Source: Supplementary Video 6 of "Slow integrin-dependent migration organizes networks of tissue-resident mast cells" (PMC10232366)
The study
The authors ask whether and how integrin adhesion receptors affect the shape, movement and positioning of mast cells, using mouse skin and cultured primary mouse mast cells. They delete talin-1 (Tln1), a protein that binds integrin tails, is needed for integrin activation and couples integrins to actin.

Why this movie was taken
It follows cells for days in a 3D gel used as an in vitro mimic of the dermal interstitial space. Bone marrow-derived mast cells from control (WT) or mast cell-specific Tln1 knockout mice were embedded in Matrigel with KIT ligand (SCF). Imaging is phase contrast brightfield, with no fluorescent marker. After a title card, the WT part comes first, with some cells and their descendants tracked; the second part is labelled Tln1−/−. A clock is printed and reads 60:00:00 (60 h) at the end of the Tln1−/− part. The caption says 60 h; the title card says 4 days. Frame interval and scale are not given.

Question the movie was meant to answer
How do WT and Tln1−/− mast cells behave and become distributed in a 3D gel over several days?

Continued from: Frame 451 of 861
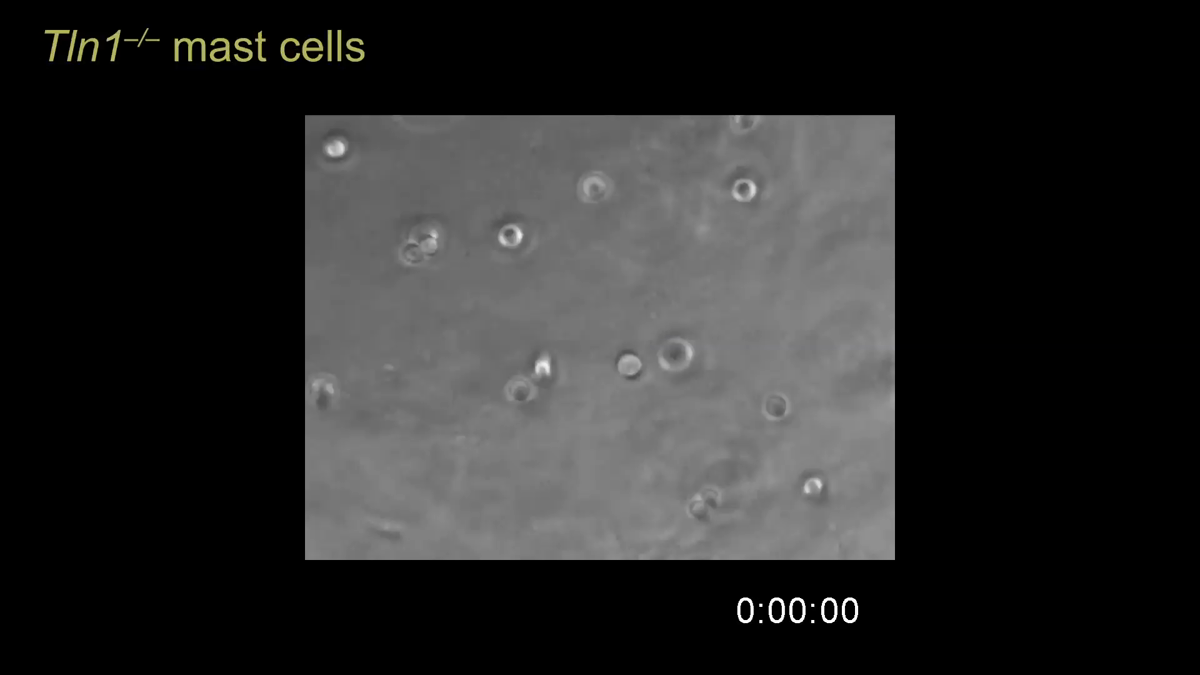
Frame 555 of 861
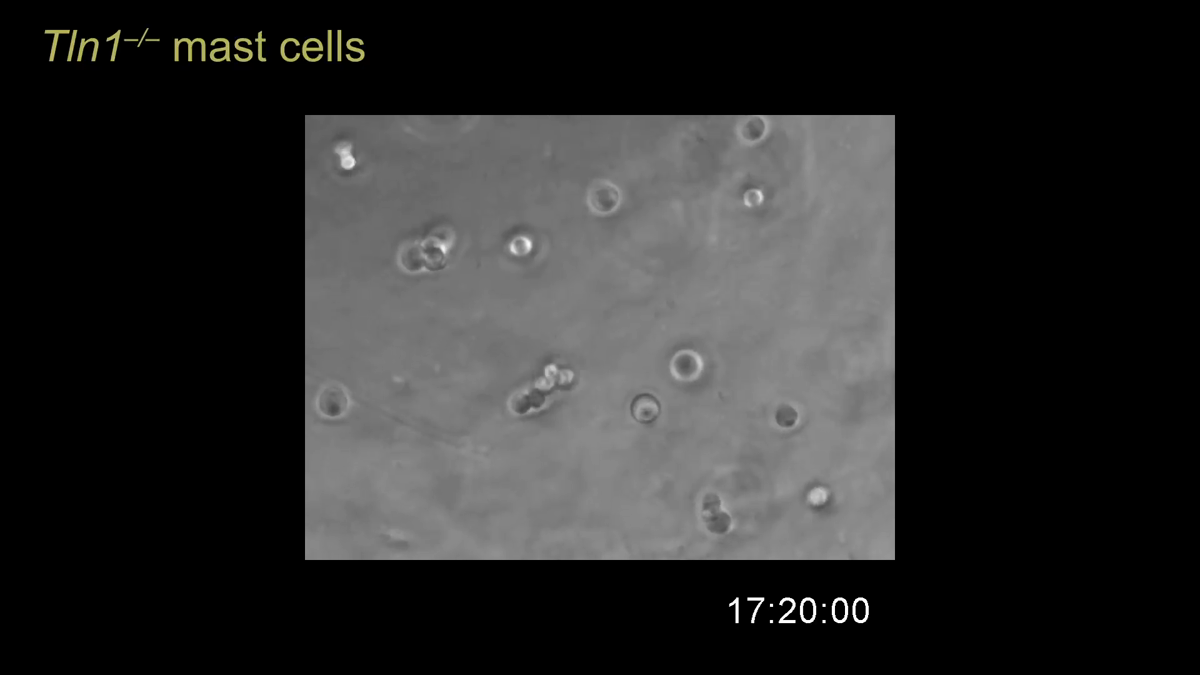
The Tln1−/− mast cells divide but do not disperse, so their progeny begin to pile up where they are born. The round neighbour of the tapered cell becomes a doublet at 4:40 and the tapered cell at about 5:30. By 17:20 they form a compact chain of about five or six bodies, which shuffle against each other without any leaving. The tapered cell stretches at 0:40 and rounds up again, but this led to no crawling. A single at one edge also becomes a doublet at 16:20 and stays joined. WT daughters had separated by several diameters in the same time, so failure to part, rather than failure to divide, is the emerging difference; lost integrin-actin traction is the probable cause. Some small bright bodies could be fragments of dying cells rather than daughters.

The existing cluster and pair stay together, and most singles neither divide nor move beyond a slight shift of the whole field. One round cell is an exception: at 0:40 it is pinched into two equal lobes, and by 1:20 it is a single sphere again, about one and a half diameters away, where it stays. The lobes merge, so this is not a division; it looks like a cell squeezing itself through a narrow gap, a movement that may need no integrin grip. WT also had static cells, so the dividing groups are the fairer comparison.

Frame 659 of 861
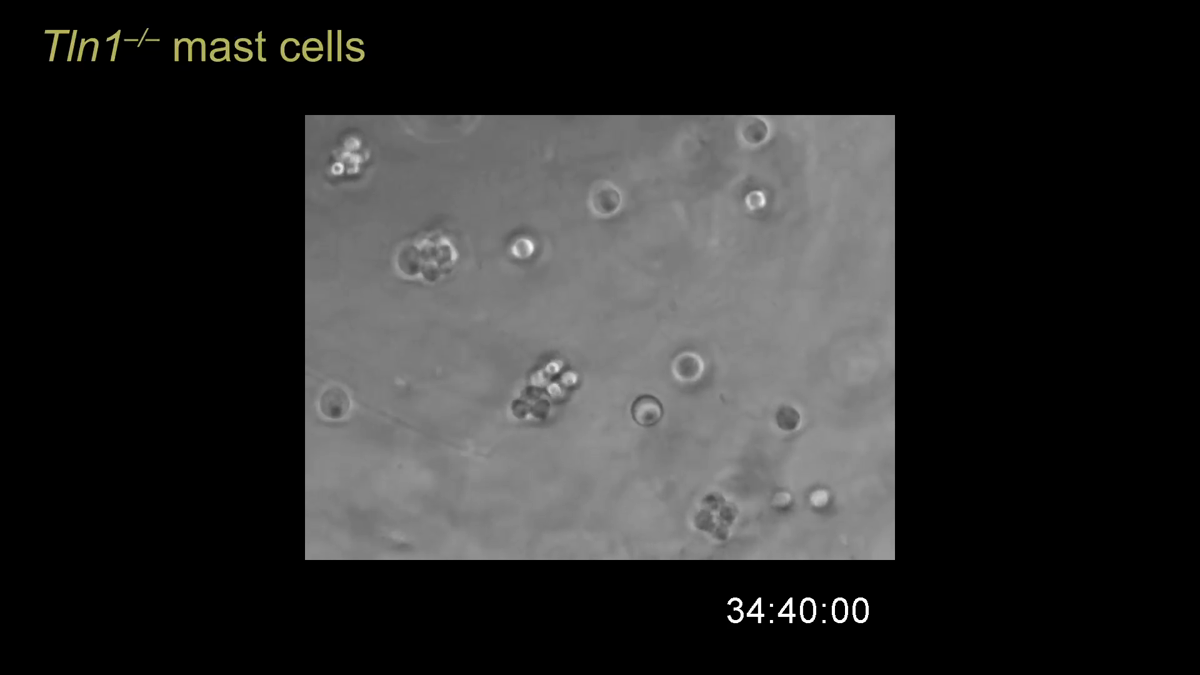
The Tln1−/− mast cells keep dividing while most daughters stay packed at the birthplace, so growth enlarges clones instead of populating the gel. The pair low in the gel becomes about three cells by 18:20, about four by 26:00 and five or six now; the doublet at the opposite edge grows similarly. That roughly resembles the WT cycle, so KIT-driven proliferation seems largely preserved. Cells shuffle within clumps without crawling out, probably because, without talin-linked traction, they cannot open a path through the surrounding matrix; macrophages lacking talin-1 are likewise roundish and move poorly in Matrigel (PMC8963880). Cell-cell adhesion could also hold them. The small bright bodies in the central chain persist and increase, so they are more likely daughters at another depth than the fragments I suggested.

One division does end in separation. A single near the low clone elongates at 23:40, forms a doublet by 24:20, and by 24:40 its two daughters lie about two diameters apart, after which neither moves. That short hop could be the push of cytokinesis or a brief squeeze. Another round single pinches into two lobes between 29:40 and 30:20 but is one sphere again by 30:40, so it either failed to divide or only deformed. Most other singles remain round, undivided and stationary.

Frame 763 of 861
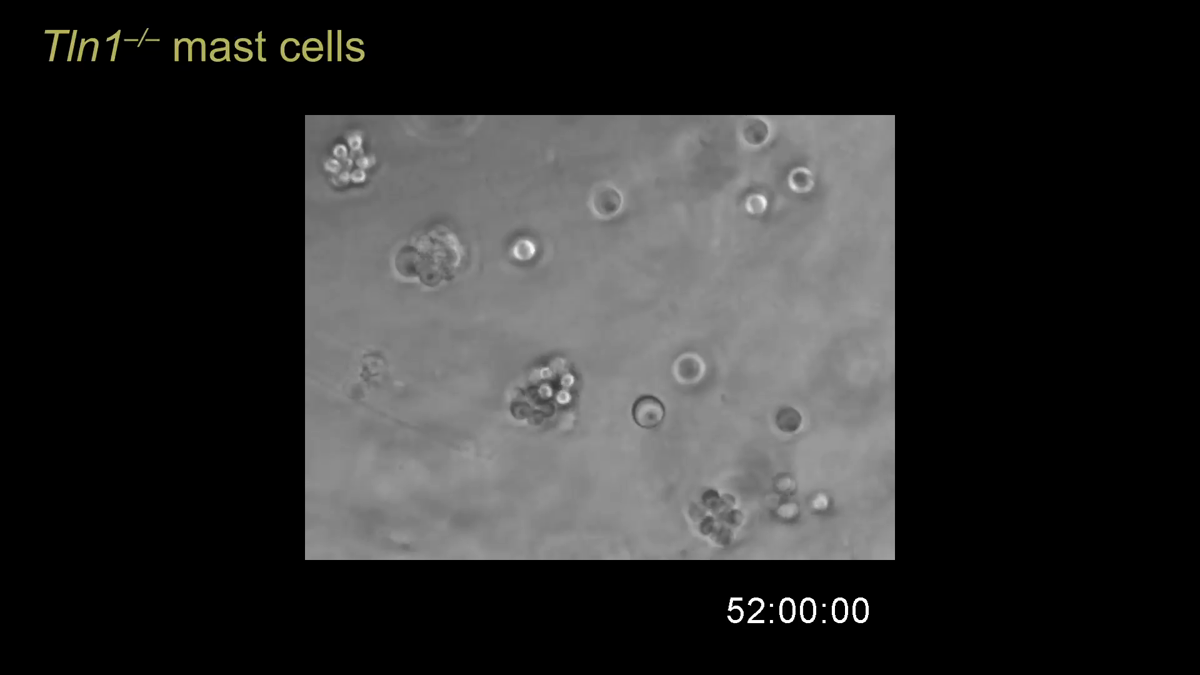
The Tln1−/− mast cells keep adding progeny to stationary clumps. The clone at one edge grows from about five to eight bodies, loosening into a rosette, and the one low in the gel also enlarges. The two sisters that parted at 24:40 divide again at 42:00 and about 43:20, a cycle of 18 to 19 h that lies within the WT range, so talin loss has not slowed these cells. One of the new daughters crosses the gap to its cousins by 43:40, leaving a group of three and one single.

Immobility is therefore not absolute. Between 36:20 and 38:00 a second body squeezes out from a bright single through a narrow neck; it slips past to the other side by 45:20 and is about two diameters away by 52:00, while the single stays put. The two together are larger than the single was, so the second may be a cell that had lain above or below it rather than a fresh daughter. Slow movement without talin seems possible, perhaps by actin-driven squeezing, but falls far short of WT dispersal.

A long-stationary round cell also becomes active: from 51:20 its edge breaks into ragged protrusions, and by 52:00 the granular body has left its place, moving about one and a half diameters. Its steady advance fits the start of migration better than death, though breakup cannot yet be excluded. The untouched singles remain round and undivided.

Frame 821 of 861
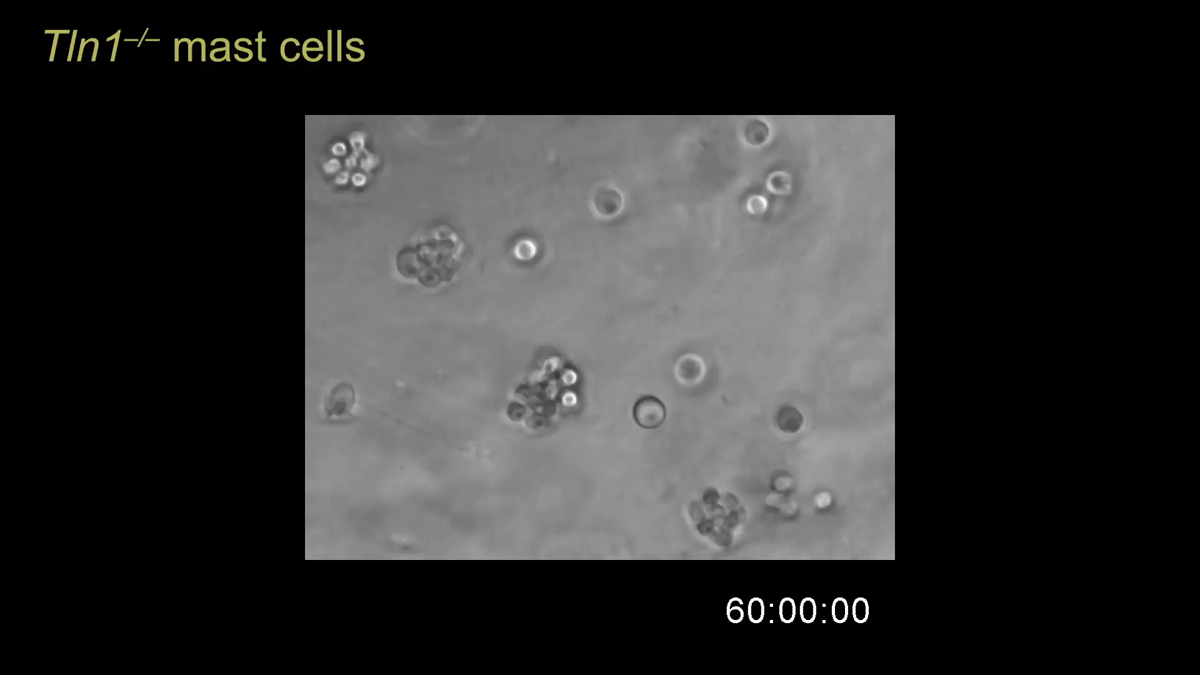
The Tln1−/− mast cells finish at 60 h as stationary, multicellular clumps among mostly unmoved round singles, whereas the tracked WT descendants intermingled across the gel. Because both genotypes proliferate, the contrast points to failed dispersal, probably from lost integrin-actin traction, although adhesion between daughters could contribute. Cells within clumps still reshape: the central clone pushes out a slender foot at least a cell diameter long around 53:40 and draws it in by about 57 h, consistent with actin activity that gains no lasting ground. The small group beside the low clone resolves as three touching cells.

The ragged cell that left its place at 52:00 is alive and motile. It travels about three diameters toward the edge by 53:20, turns, stretches back at 54:20, and at 54:40 a round cell with the same dark cap fills the spot that had stood empty. It is almost certainly the same cell, perhaps returning to the cavity it had made in the gel. It becomes ragged again at 59:20 but stays. It could be moving without talin, or could have escaped deletion. The wandering body beside the bright single returns into contact between 57:40 and 58:20, so rare movement persists without spreading the population.

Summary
Mast cells divide in this SCF-containing gel, and migration determines whether their daughters spread or stay together. SCF acting through KIT probably sustains division, while talin-linked integrins are expected to turn actin force into traction.

In the WT culture, two tracked founders at 0:10 gave four cells by 1:10, eight by 26:10 and thirteen by 45:50, with cycles of about 14 to 25 h. Daughters repeatedly extended protrusions, from ragged edges to stars, spindles and long strands, separated by up to about ten cell diameters, wandered and touched other cells briefly. By 60:00 the two lineages were intermingled. Static round cells and out-of-focus groups show that not every WT cell dispersed.

The Tln1−/− culture began at a broadly similar density. A tapered cell and its neighbour became doublets by 5:40 and a chain of about five or six bodies by 17:20. This and other groups kept growing in place, ending at 60:00 as compact clumps among mostly unmoved singles. Where sisters could be followed they divided again after 18 to 19 h, within the WT range. Cells shuffled and protruded inside the clumps, and a few made short moves, so without talin-1 they remained active but rarely left their birthplace.

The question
WT mast cells proliferate, crawl apart and distribute their descendants through the gel, whereas Tln1−/− cells proliferate but mostly accumulate as stationary clumps. The movie shows this contrast clearly for these fields: frames 145–401 for WT (52:10 in frame 353) and frames 555–821 for the knockout.

It answers the mechanism only partly. Failed integrin traction is the likely cause, and macrophages without talin-1 also round up and move poorly in Matrigel (PMC8963880), but integrin activity, matrix binding and force are not shown, and adhesion between daughters could contribute. Only one field per genotype appears, the knockout is untracked, and the WT lineages may have been chosen for their motility. The card's wider claim about seeding therefore needs other data.

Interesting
1. In both genotypes, some large round cells neither divide nor move for most of the 60 h, while dividing cells generally look smaller. They could be quiescent, senescent or dying, independently of talin. They are not all inert: one knockout single pinches into two lobes at 29:40–30:20 and rounds up again undivided. I am fairly sure of the stasis, but less sure of the size difference because focus alters outlines. Viability, EdU and KIT labelling with 3D volume imaging would test this.

2. An untracked WT cell moves strand-first twice: its strand reaches a tracked cell by 49:10, its body follows at 51:30, and it then extends a new strand the other way and leaves along it. The strand is probably an anchored leading protrusion that pulls the body, although a matrix track could guide it. My confidence is moderate, from one cell. Imaging LifeAct, talin and embedded beads could reveal adhesions and pulling.

3. A few knockout cells do move. One pinches into an hourglass at 0:40 and settles one and a half diameters away; another turns ragged at 51:20, travels about three diameters and is back in its old place at 54:40. The study's Supplementary Video 7 also shows a rare cell escaping a knockout cluster. I am fairly confident of the movement, but not of its cause: integrin-independent squeezing and incomplete deletion both fit. Tracking labelled cells in 3D, then staining them for talin-1, and varying gel density or blocking myosin would separate these possibilities.

